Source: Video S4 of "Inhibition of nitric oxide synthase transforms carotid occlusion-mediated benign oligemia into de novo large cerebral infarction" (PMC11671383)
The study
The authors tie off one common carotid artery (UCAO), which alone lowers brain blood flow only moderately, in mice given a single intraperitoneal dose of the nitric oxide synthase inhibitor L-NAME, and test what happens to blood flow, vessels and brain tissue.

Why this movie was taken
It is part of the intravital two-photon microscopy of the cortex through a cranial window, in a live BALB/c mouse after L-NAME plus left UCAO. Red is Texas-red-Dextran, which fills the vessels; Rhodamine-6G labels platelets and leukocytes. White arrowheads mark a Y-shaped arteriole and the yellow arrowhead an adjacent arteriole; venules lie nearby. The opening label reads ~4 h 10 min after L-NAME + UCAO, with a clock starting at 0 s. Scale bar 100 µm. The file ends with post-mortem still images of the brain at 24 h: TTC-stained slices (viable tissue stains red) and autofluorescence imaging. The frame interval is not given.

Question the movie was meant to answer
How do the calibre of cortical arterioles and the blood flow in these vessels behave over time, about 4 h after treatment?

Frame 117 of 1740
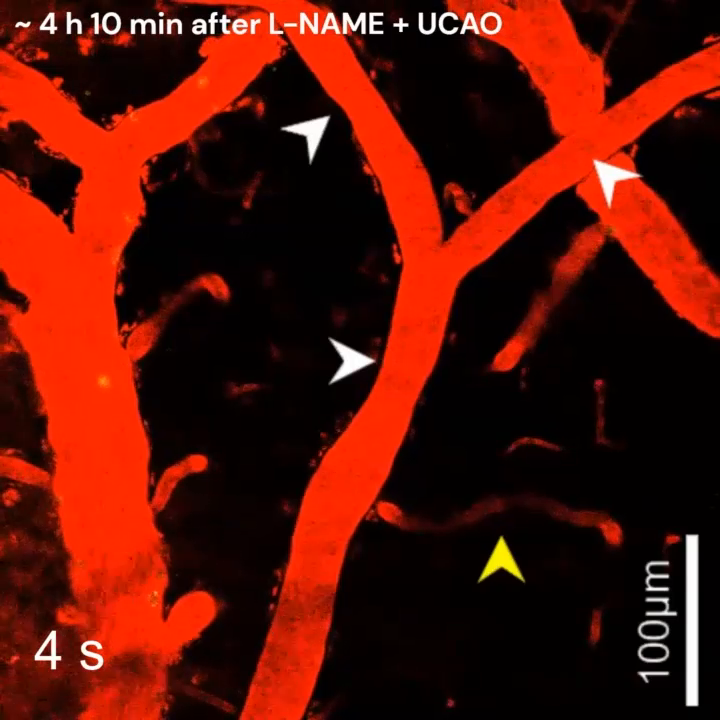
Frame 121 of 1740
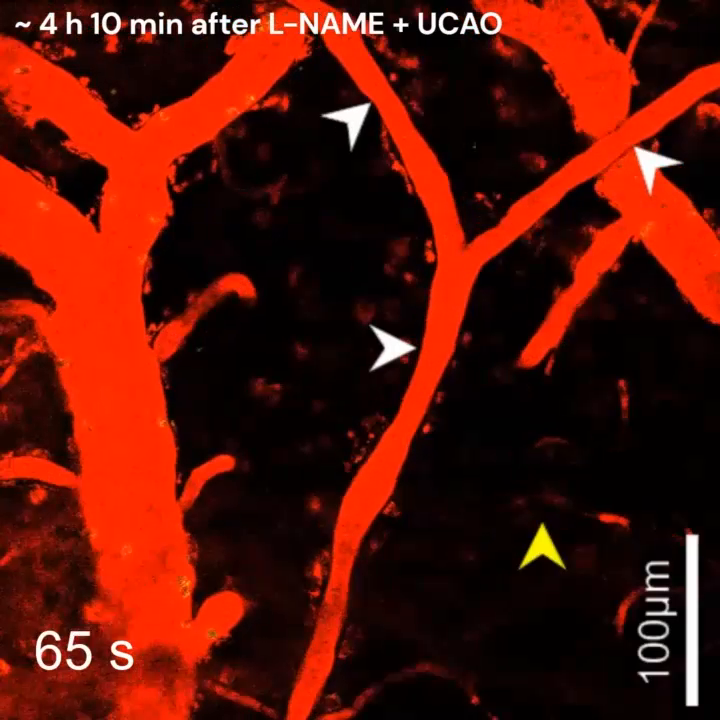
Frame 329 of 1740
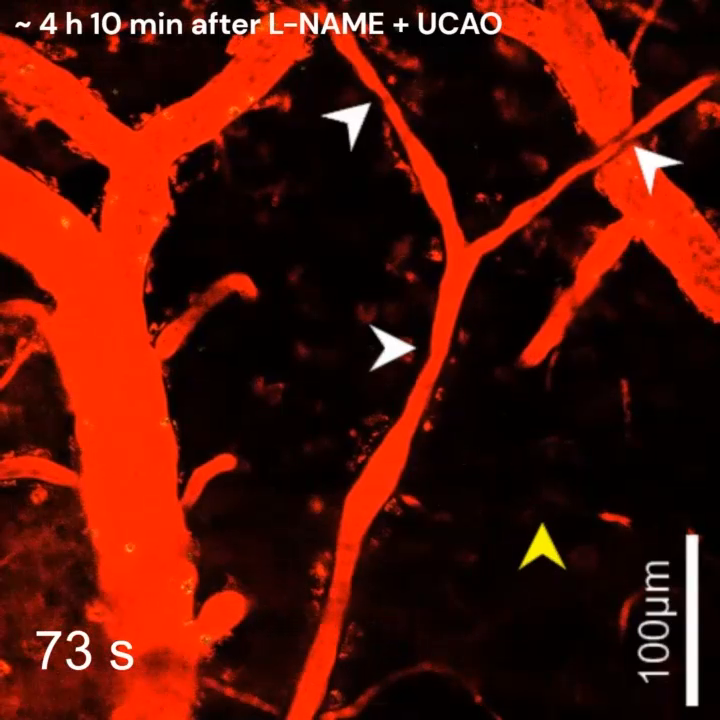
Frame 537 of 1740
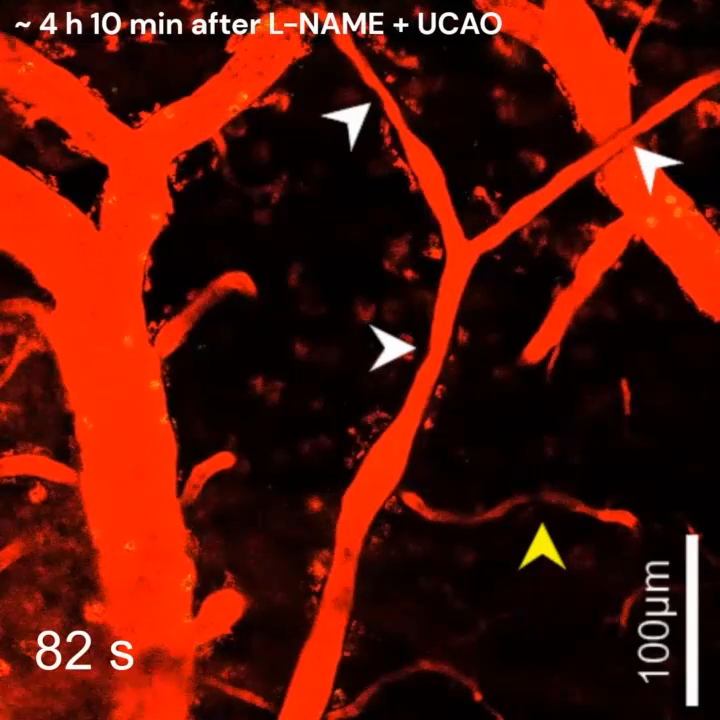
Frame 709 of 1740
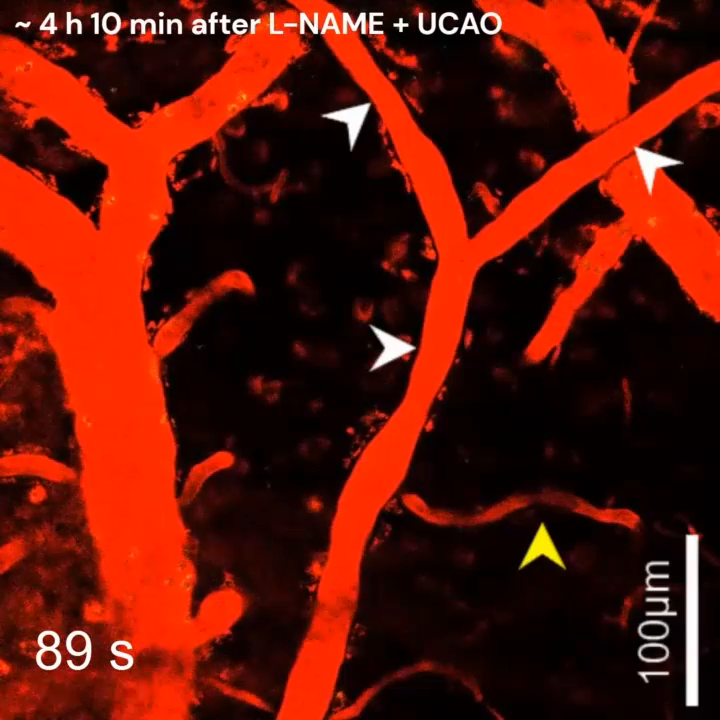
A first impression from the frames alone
Recovery crosses the field in an order that fits a slow front, not a uniform pressure change. The adjacent arteriole regains dye first (near end about 72-73 s) and the lower stretch widens from about 75 s. The branch crossing the venule follows from about 78 s, while the trunk near its arrowhead lags to about 82 s. The other branch tightens until about 80 s and relaxes last. The lower stretch was also the first seen fully narrowed, and the other branch reached its minimum late, so contraction and release seem to share an order. The sites span roughly 200-350 µm and the delay is about 5-9 s, which implies tens of µm/s, or a few mm/min. That is the range known for spreading depolarization and far slower than conducted vasomotor responses along endothelium. The order fits a roughly planar front crossing the tissue obliquely better than propagation along the vessel, because the crossing branch recovers before the nearer trunk. Front and trigger are inferred; no marker reports depolarization.

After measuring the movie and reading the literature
Squeezed brain arteries reopen in staggered order
In one episode in one mouse, a forked brain artery that had narrowed to about a quarter to a half of its width reopened piece by piece over roughly 10 seconds rather than all at once, which argues against a simple pressure change and fits, without proving, a slow wave passing through the tissue.

What cannot be settled comes first. This is one episode in one mouse, with no depolarization marker and with 61 s missing while the constriction began. When whole branches were held out, a straight-front model predicted no better than the mean.

The staggered recovery itself is real. I measured lumen width at 23 sites on the Y arteriole. The vessel narrowed from 35 µm at its lower end and 21-29 µm in its branches to about a quarter to a half of that. The lower stretch was fully narrowed by about 68 s, when the branches were still closing. It began to widen at 73-75 s, the crossing right branch at about 80 s, the upper trunk at 82 s and the left branch at 84.5 s. Half recovery ran from 79 to 89 s. The right branch led the left in 42 of 42 site pairs and the upper trunk in 28 of 28. One band of the venule stayed at 57-58 µm, a second was noisier, and image shift was small. Half-recovery times held at two thresholds, though the lowest threshold moved the mid trunk by about 6 s. A uniform pressure change as sole cause is very unlikely.

A tissue front is only partly supported. A plane moving up and left at 21-35 µm/s explains 75% of the variance in time of minimum, 73% in first widening, but 47% at half recovery. Reassigning vessel blocks matched it in only 4 and 13 of 384 arrangements for the first two, but in 57 of 384 at half recovery. It beats one speed along the vessel, and the similar-calibre daughters differ by 3 s. Against it, a separate slope per branch fits as well, the mid trunk starts early and finishes late, and one end of the adjacent arteriole refills 4.5-7 s too early.

The setting makes a spreading event likely. Speckle movies of the same model show a spreading drop in 2 of 3 and a staggered recovery in 1 of 3; Video 2 is nearly simultaneous. The authors link this to spreading depolarization. Figure 5B labels the adjacent arteriole as dilating 8 s before the Y, while its legend calls them congruent. Figures S7 and S8 show only hourly snapshots and group means.

Two-photon papers already show constriction then dilation of arterioles with spreading depolarization, and a review cites propagated arteriolar dilation. What remains new is a site-by-site order of release in this model. An uncut recording with an electrode or calcium reporter would decide it.

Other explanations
1. Local/segmental release set by wall tone and network hydrodynamics, no tissue front (~27%). For: per-branch model fits as well; plane fails held-out branches; mid trunk starts early and ends late; adjacent arteriole refills from both ends with the middle last. Against: similar-calibre daughter branches differ by 3 s in 42 of 42 pairs; end or minimum diameter predicts minimum and 10% times far worse than the plane (by 17-22 AICc units; by 11-17 at 25-50%).
2. Conduction along the vessel wall from the lower end (~8%). For: lower stretch leads 42 of 42; left branch progressive. Against: right branch half-recovers before the upper trunk leading to it in 28 of 28 pairs; single-speed path R2 0.53, 0.41, 0.15; classical conducted responses are far faster (established knowledge). Flow direction could not be read.
3. Uniform pressure or systemic change as sole cause (~3%). Against: 10 s spread at 50% recovery, venule steady. The paper's stable heart rate and pressure are from other animals. Video 2's near-simultaneous change shows global-looking events exist.
4. Focus/drift or display artefact (~2%). Against: small shift, steady venule band, stable 50% times at two thresholds. It does weaken the adjacent-arteriole timing, which rests on dye brightness in a vessel dipping through the plane.

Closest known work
Nearest opened: PMC8037646, mouse two-photon; KCl-evoked spreading depolarization, astrocyte calcium wave at 77.5 ± 25.2 µm/s coincident with arteriolar constriction (to ~75% of baseline), then dilation. Same: transient arteriolar constriction then release with a travelling event. Differs: evoked, marker present, penetrating arterioles, no NOS inhibition or carotid occlusion, faster wave, and no map of release along a branching arteriole in the passages read.
PMC11671383 (source, opened): same movie; spreading ischaemia at whole-brain scale; no within-field order or speed found.
PMC6594042 (opened): two-photon; spreading depression gives ~61% lumen-area loss then dilation. Differs as above.
PMC3610342 (review, opened): spreading depression 2-4 mm/min; initial hypoperfusion augmented by NO inhibition; cites Dreier 1998 (spreading ischaemia with NOS inhibition plus high potassium), Osada 2006 ('Spindle-shaped constriction and propagated dilation of arterioles during cortical spreading depression'), Tomita 2002 and Chuquet 2007. Those originals were not opened; Osada, by title, may already hold the core idea.
Left as new: site-by-site order of release in one spontaneous episode under NOS inhibition plus carotid occlusion.

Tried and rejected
Flow direction from the green channel: no usable streaks. Ordering by end or minimum diameter: poorer than the plane. Within-branch planes: too collinear to give a meaningful speed. Leave-one-branch-out: plane no better than the mean. Block permutation: plane distinctive for minima (4 of 384) and 10% (13 of 384), not for 25% (48) or 50% (57). Only four blocks, so these are descriptive, not p values. Laser-speckle speed in physical units: no scale bar in the movies; a crude estimate from the ~1.3 mm ROI gives roughly 90-100 µm/s, about three times faster than here, which if right counts against a simple match. Video 3 recovery fits a plane poorly (R2 0.28). The 0-4 s segment shows no constriction order.

